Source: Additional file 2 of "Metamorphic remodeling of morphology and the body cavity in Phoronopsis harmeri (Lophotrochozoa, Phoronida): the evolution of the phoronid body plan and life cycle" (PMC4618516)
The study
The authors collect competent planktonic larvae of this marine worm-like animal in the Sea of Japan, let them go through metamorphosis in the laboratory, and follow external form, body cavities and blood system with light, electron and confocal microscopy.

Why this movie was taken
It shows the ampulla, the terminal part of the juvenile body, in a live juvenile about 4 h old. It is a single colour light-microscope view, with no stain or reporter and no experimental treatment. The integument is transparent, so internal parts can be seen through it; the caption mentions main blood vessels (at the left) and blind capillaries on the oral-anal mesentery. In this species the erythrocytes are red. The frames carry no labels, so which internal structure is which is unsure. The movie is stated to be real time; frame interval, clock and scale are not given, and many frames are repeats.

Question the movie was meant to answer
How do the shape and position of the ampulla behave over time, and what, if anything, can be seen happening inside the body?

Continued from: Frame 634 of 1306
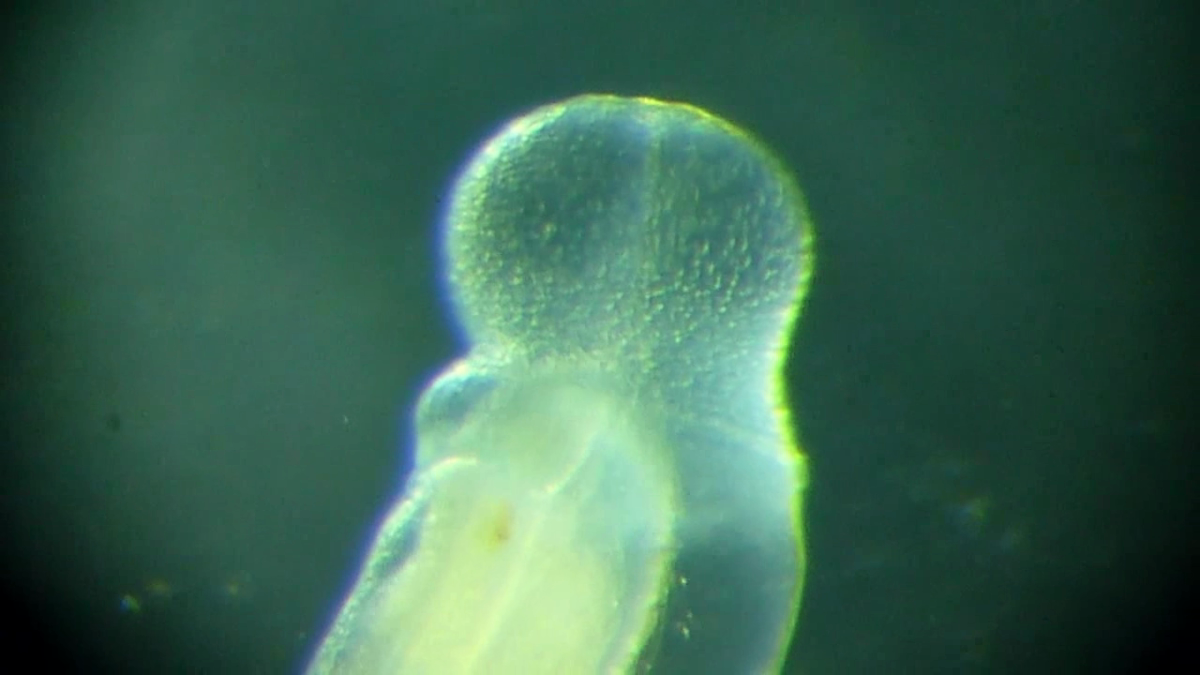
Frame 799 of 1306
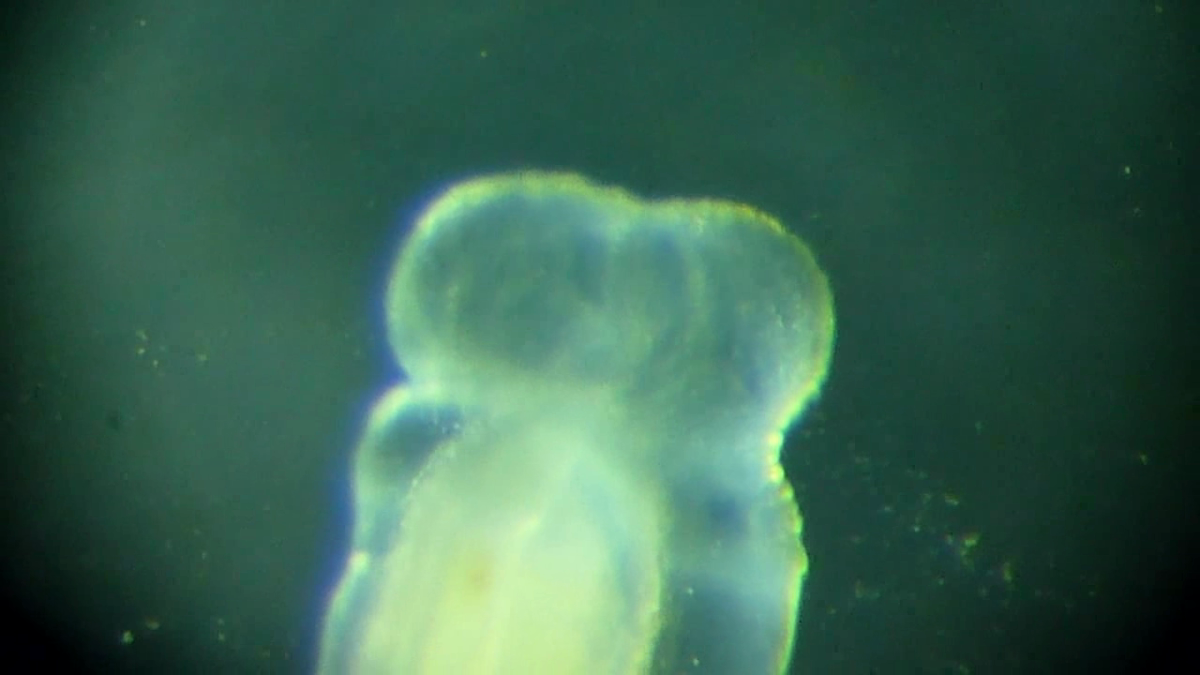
The juvenile runs another squeeze cycle: it opens the waist, shortens the ampulla, then constricts it again just beyond the gut. The convex side relaxes first and the concave pocket flattens, merging bulb and base into one leaning chamber. Transverse wrinkles return on the concave flank, again fitting lengthwise shortening. That flank then folds inward and the clear pocket refills, with the convex side pinching in last. Both the earlier double-sided waists and this one formed near the gut front, so circular muscle probably contracts repeatedly in this region.

The new bulb is shorter but wider, as expected when longitudinal muscles shorten a wall around trapped coelomic fluid. Its tip slopes, then dips into two lobes, close to where the lengthwise line meets the wall. That line may therefore be a mesentery tethering the tip, or simply a fold.

Curved rims reappear inside, sharper partly because focus has moved deeper, so they could be infoldings or internal membranes. The gut mostly keeps its place behind the waist, and no blood flow is visible.

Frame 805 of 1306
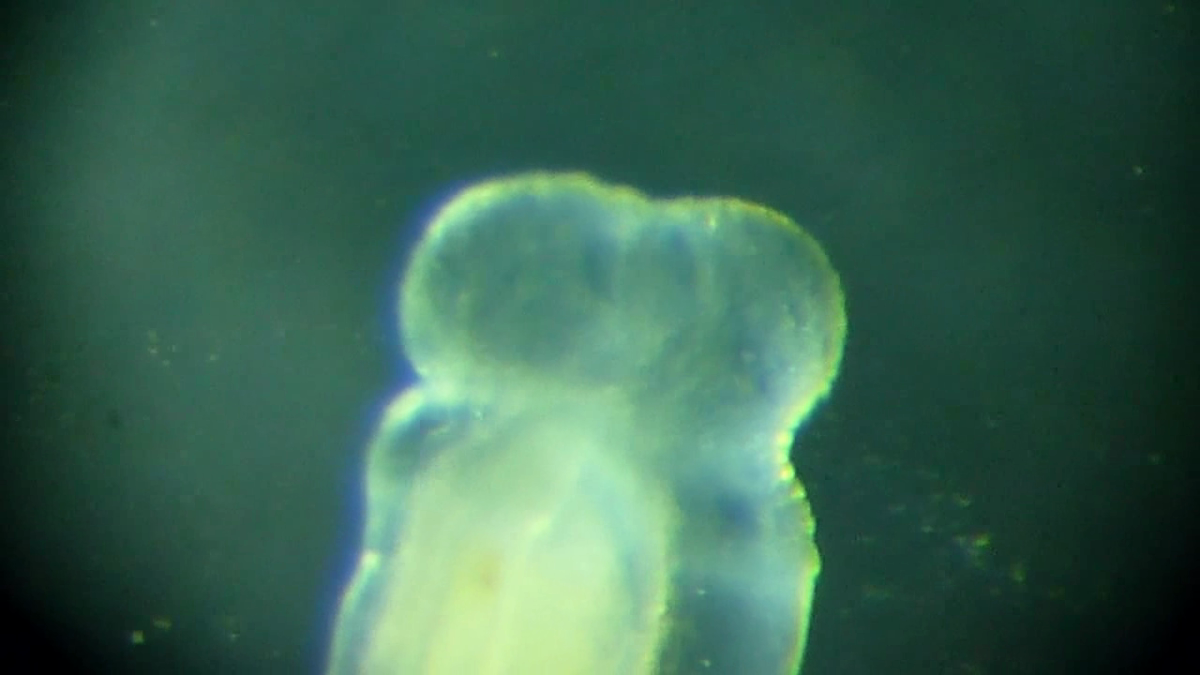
The juvenile holds its squeeze: the waist beyond the gut stays closed on both sides, and the two-lobed bulb keeps its width and its tip dip. Circular muscle is therefore probably sustaining tension, with coelomic fluid keeping the bulb inflated, although this interval is too brief to show how long the hold lasts. The sideways displacement is shared by debris outside, so it is not a body movement. The gut and its spot also keep their place behind the waist.

The only local change is in the concave pocket, where the clear space looks smaller and its inner margin brighter. The gut or folded wall may be pressing into it, but a slight focus change could do the same. Inside the bulb the curved rims soften while specks near the tip and pocket sharpen, which suggests that rims and specks lie at different depths, without settling whether the rims are infoldings or internal membranes. Blood flow is not visible.

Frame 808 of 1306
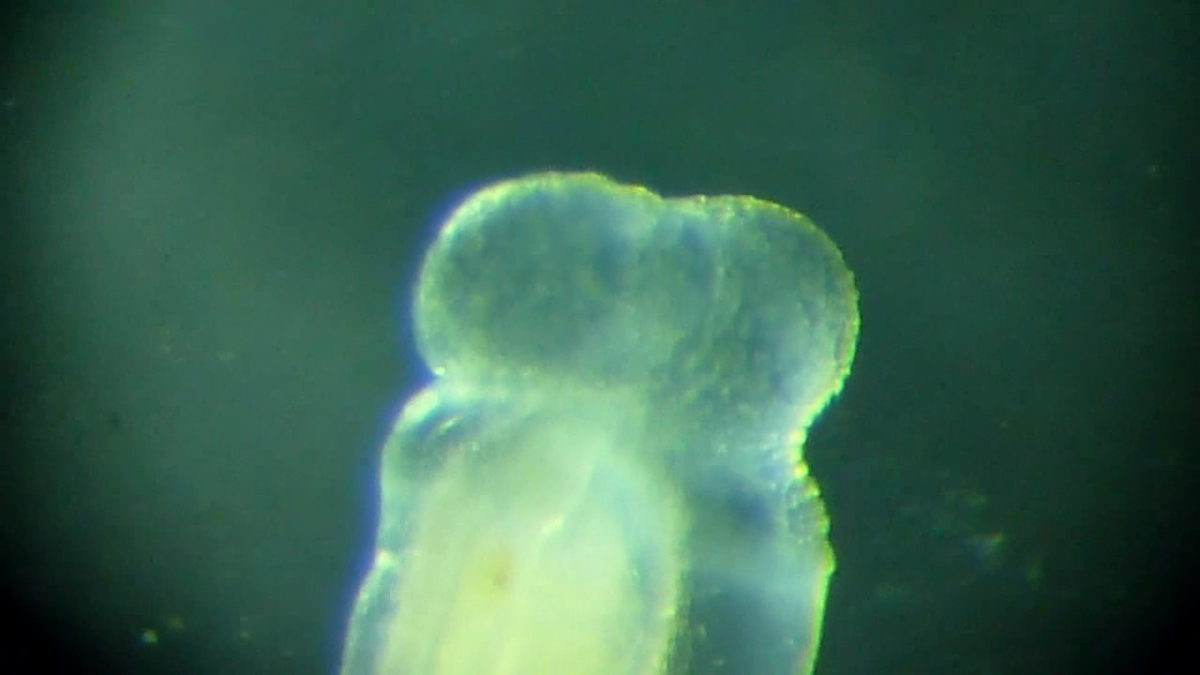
The juvenile still holds its squeeze. The waist, the two-lobed bulb and the gut front keep their shape, and the sideways displacement is shared by debris outside, so muscle tone and coelomic pressure show no visible change.

A focus shift toward the near body wall adds structural detail. Fine bumps now cover the bulb and reach the waist while the internal rims fade, supporting bumps in the wall and rims deeper down. On the convex side, the bumps crowd into short rows beside the pinch and the flank beads are coarsest there, as expected if epidermis is bunched into the fold. They are sparse over the clear space farther toward the trunk, but that wall may be out of focus.

Oblique streaks sharpen in the concave pocket, so its earlier brightening was probably folded wall coming into focus rather than gut pressing in. The brownish spot also sharpens, suggesting that it lies on the near side of the gut; its identity remains unknown. Blood flow is not visible.

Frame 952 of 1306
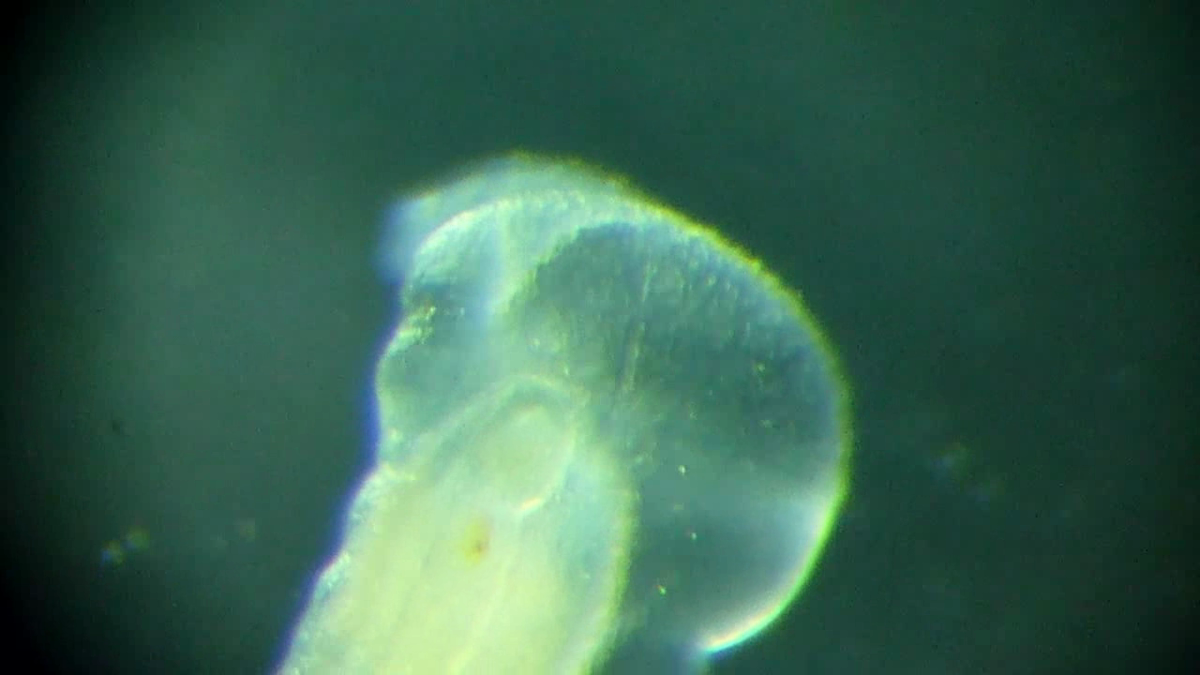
The juvenile releases its waist and bends the ampulla toward the concave side, turning the two-lobed bulb into one lopsided dome. The tip dip fills first, while a small pit sinks into the near wall. The convex pinch then opens abruptly, and the concave pocket flattens last. Circular muscle probably relaxes while longitudinal muscle shortens the concave side: that flank crumples, the pit lengthens into a fold, and the tip wall doubles over like a hood. Displaced coelomic fluid would then stretch the opposite wall, which balloons and overhangs the trunk at a sharp new basal constriction.

The gut tilts slightly within the base. Against the debris outside, it also draws back toward the trunk by about a tenth of the ampulla's width, so the trunk probably shortens too. A rounded outline within the gut front becomes clearer.

A thin strand from near the gut front toward the tip sharpens as the wall bumps fade with deeper focus, and fine filaments begin to fan beside its base. Both favour mesentery with blind capillaries over a surface fold. The strand remains after the dip fills, so a slack strand could still join the tip. Specks near the gut could be coelomic cells or wall granules; blood flow is not visible.

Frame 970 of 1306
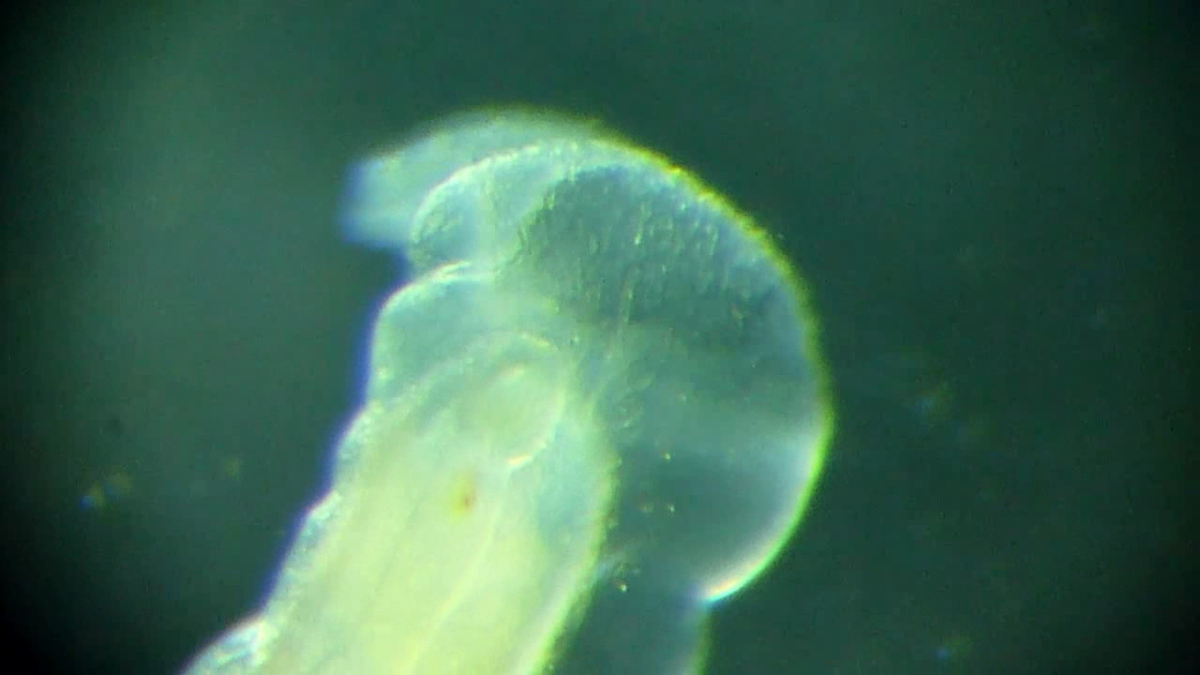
The juvenile keeps bending its ampulla toward the concave side, and the crumpled flank there folds into a true cleft. The loose wrinkles draw together gradually into one crease that runs inward toward the near-wall fold, while the wall on its trunk side rounds into a smooth lobe. The hooded tip reaches farther over that side. Sustained shortening of longitudinal muscle probably closes the crease, with coelomic fluid filling the lobe. The convex balloon and its basal constriction persist, so pressure there seems maintained. Most of the overall displacement is shared by debris outside, and the gut hardly moves within the body.

Beside the gut front, the fine filaments still fan into the coelomic space near the base of the thin strand. They could be blind capillaries on the mesentery, as the caption describes, or mesenteric or muscle fibres. Their persistence as the wall refolds further favours an internal strand over a surface fold. No filament visibly pulses or fills with red cells, so blood flow remains unseen.

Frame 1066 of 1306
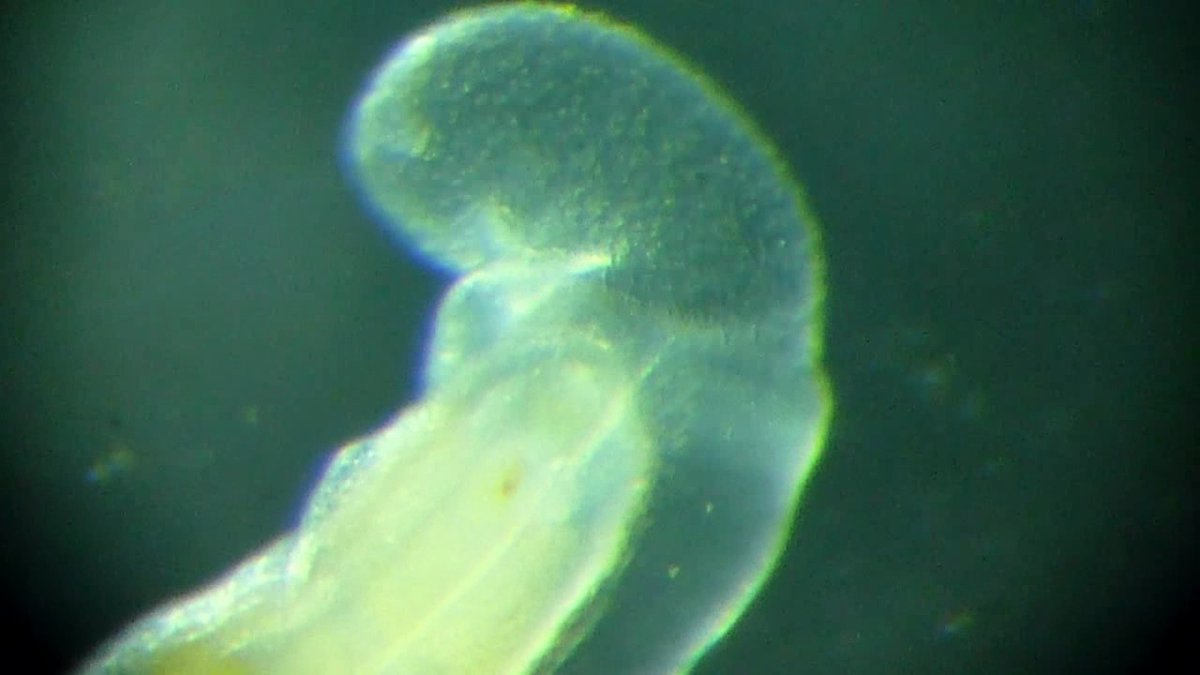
The juvenile reinflates its folded tip into a smooth, finger-like bulb, still bent toward the concave side. First the convex basal constriction opens while a new pinch forms nearer the tip, just beyond the gut; the balloon between them then flattens. The hood fills out, and the near-wall fold shrinks to a short ridge that withdraws into the concave cleft. The full unfolding supports the hood and rims being infolded wall. The cleft stays closed, so contraction there persists, whereas the convex pinch finally eases to a shallow notch.

Coelomic fluid now shows its movement: from about frame 1040, several bright specks beside the gut drift tipward past both gut and wall. They are therefore probably free cells or particles carried by the fluid. Contraction of the trunk wall probably drives this flow, while muscle in the unfolding tip relaxes.

Dense bumps cover the bulb but end abruptly at a transverse line across the waist, which remains as the pinch eases. This revives the rough-to-smooth epidermal boundary I had dropped, perhaps marking a gland-rich terminal region, though focus may exaggerate it. The trunk and gut lean further over. The strand persists near the gut front, but the filaments fade; blood flow is not visible.

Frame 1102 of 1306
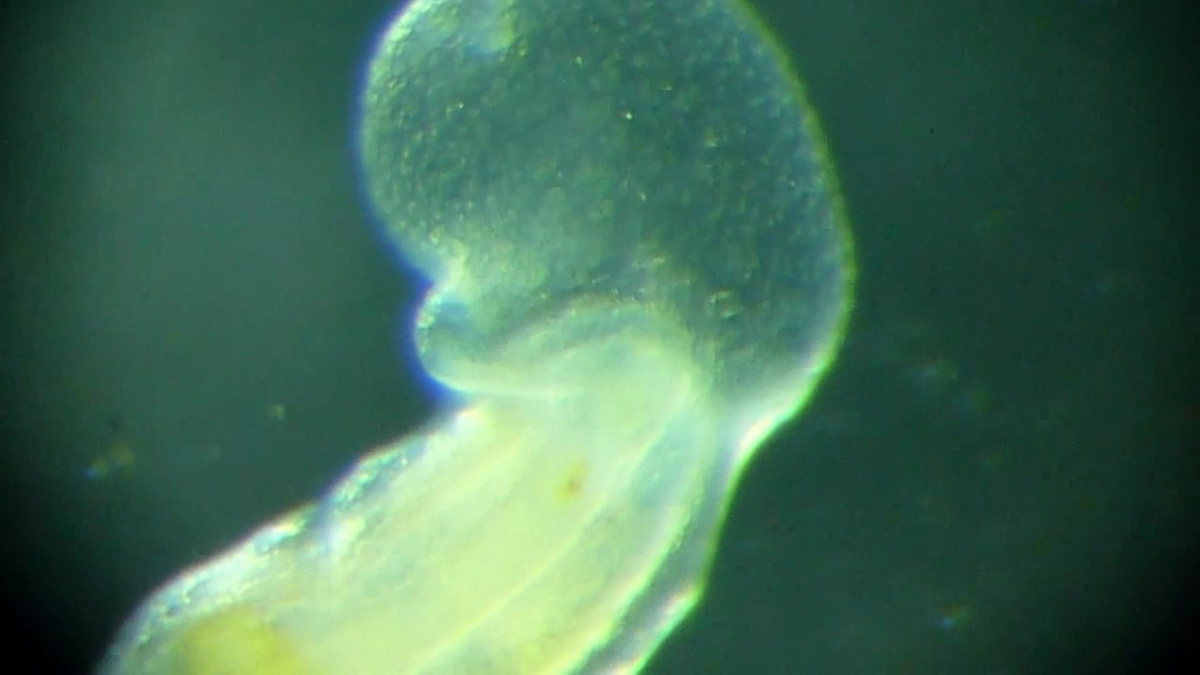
The juvenile squeezes fluid from beside its gut into the ampulla, inflating a broad bulb above a tight neck. Bright specks in the coelom show the flow directly: they run tipward between gut and convex wall, about four times faster than before, and blur from view at the closing neck within about ten frames. They therefore move in the fluid and are not part of the wall. The convex trunk wall draws in steadily until only a thin coelomic strip remains beside the gut, while the gut with its spot shifts toward that wall and may help plug the passage. The bulb widens, unbends and pushes its tip out of the field. Debris outside stays put, so these are real movements. Circular muscle probably contracts along this stretch of trunk, not just at a ring; gut shift and slight rotation could add to the narrowing.

On the concave side, the deep ridge of the old cleft fades and a crease sharpens nearer the trunk, leaving a small rounded lobe. The neck thus grips the gut front, closer to the trunk than the earlier waists.

Bumps now reach the neck and their sharp transverse edge vanishes, weakening my epidermal boundary again. Blood flow is not visible.

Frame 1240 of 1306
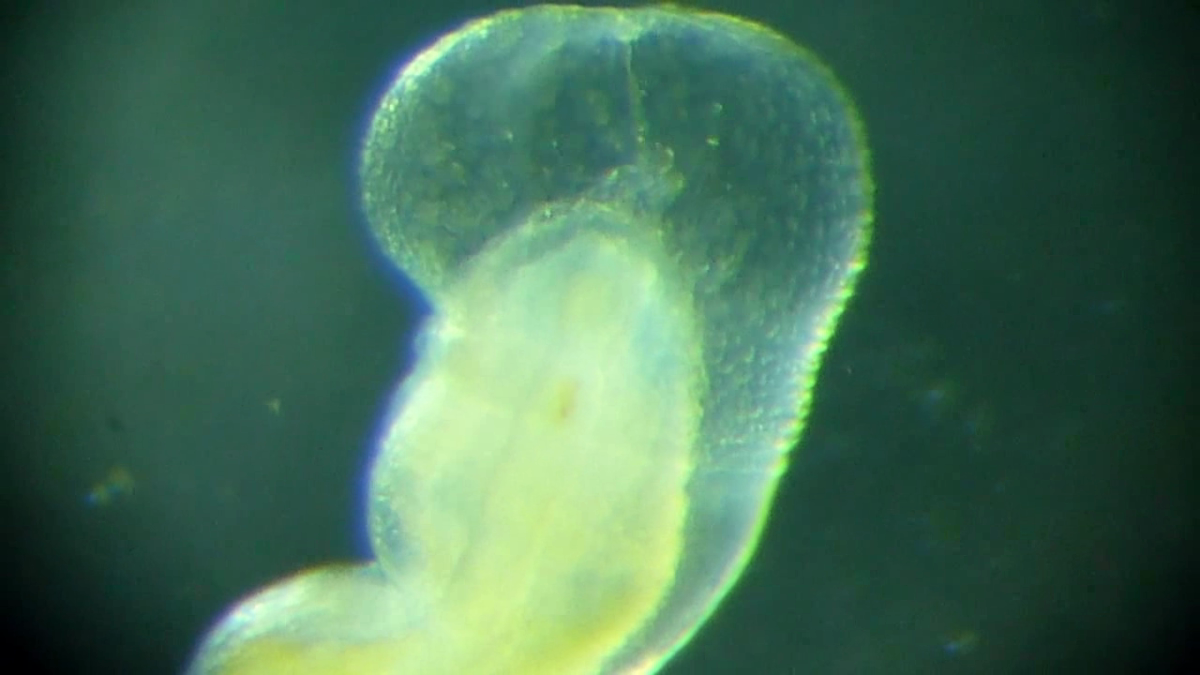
The juvenile moves its squeeze tipward and pushes the gut into the ampulla. The small concave lobe unfolds first as the gut front advances past the old neck. A new convex pinch then forms beside the gut front, trapping a small bulge that shrinks and flattens, and the concave side pinches in last. Circular muscle probably tightens progressively toward the tip. The convex wall finally straightens and coelomic space reopens beside the gut, while the trunk unbends here but folds more sharply farther back. The tip, out of view at first, returns flattened and the bulb ahead of the gut is shorter, so longitudinal muscle probably contracts too; only a small part of the return is shared by debris.

Bright specks inside the bulb shift past the strand and toward the gut, as expected of particles loose in coelomic fluid. The strand reappears, running straight from a small tuft at the gut front to a shallow tip dip, partly through deeper focus. That supports a mesentery, perhaps carrying a blind capillary, and the tether idea.

Bumps again end at a transverse line, with a small knob on the convex margin where the earlier neck gripped. The rough-to-smooth boundary is therefore probably real, and I dismissed it too readily. Blood flow is not visible.

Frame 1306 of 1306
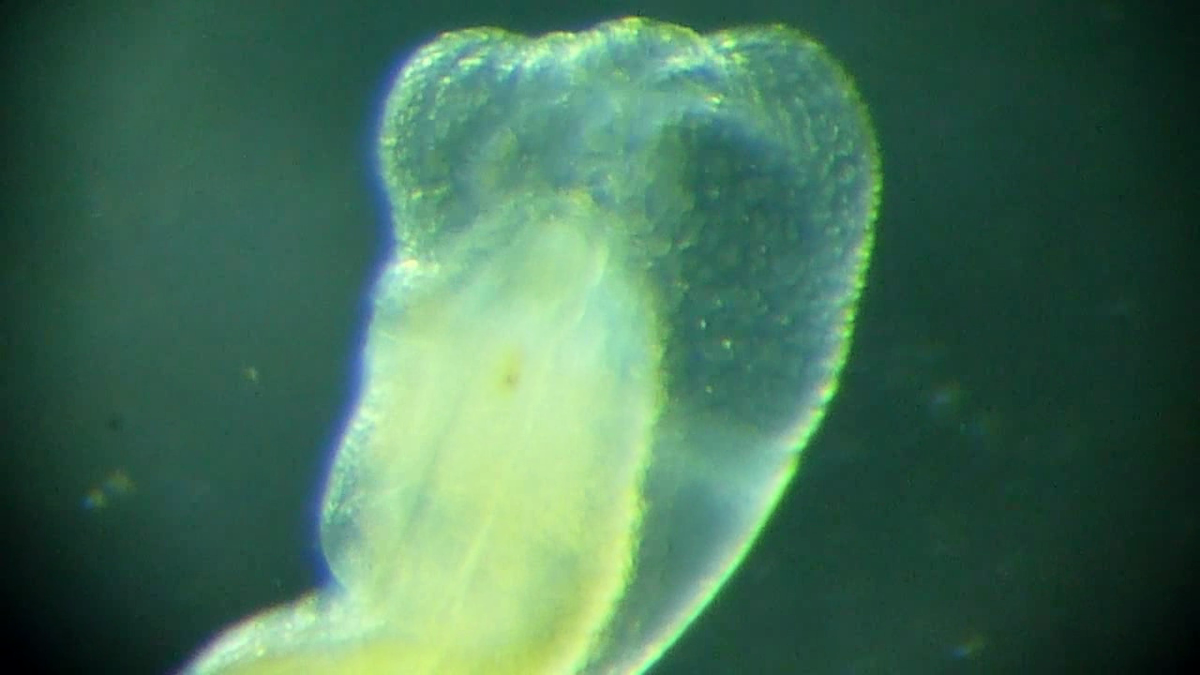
The juvenile shortens its ampulla again while widening around the gut, and the broad bulb becomes boxy. The tip flattens first, then puckers into a central knob flanked by dips, ending as three scalloped lobes above curved folds. Longitudinal muscles probably gather the tip wall and push coelomic fluid back along the trunk. Bright specks show that backflow: they travel from the bulb down the convex side of the gut while debris outside stays nearly still. Clear space widens there as the gut and its spot shift steadily toward the concave flank. The concave pinch first sharpens to a bright crease, then largely opens at the end, so circular tension there has probably eased.

The knob rises near where the strand met the tip. The strand has blurred and is probably slack, because the tip now lies closer to the gut, so this neither supports nor excludes a tether. Bumps still end at the transverse line even as focus shifts, which supports a real epidermal boundary.

Pale lengthwise streaks over the gut could be folds, muscle or vessels, but none visibly pulses or shows red cells. The movie thus shows repeated muscular squeezing, coelomic fluid driven both ways and, early on, a beating vessel on the gut front, without resolved red cells.

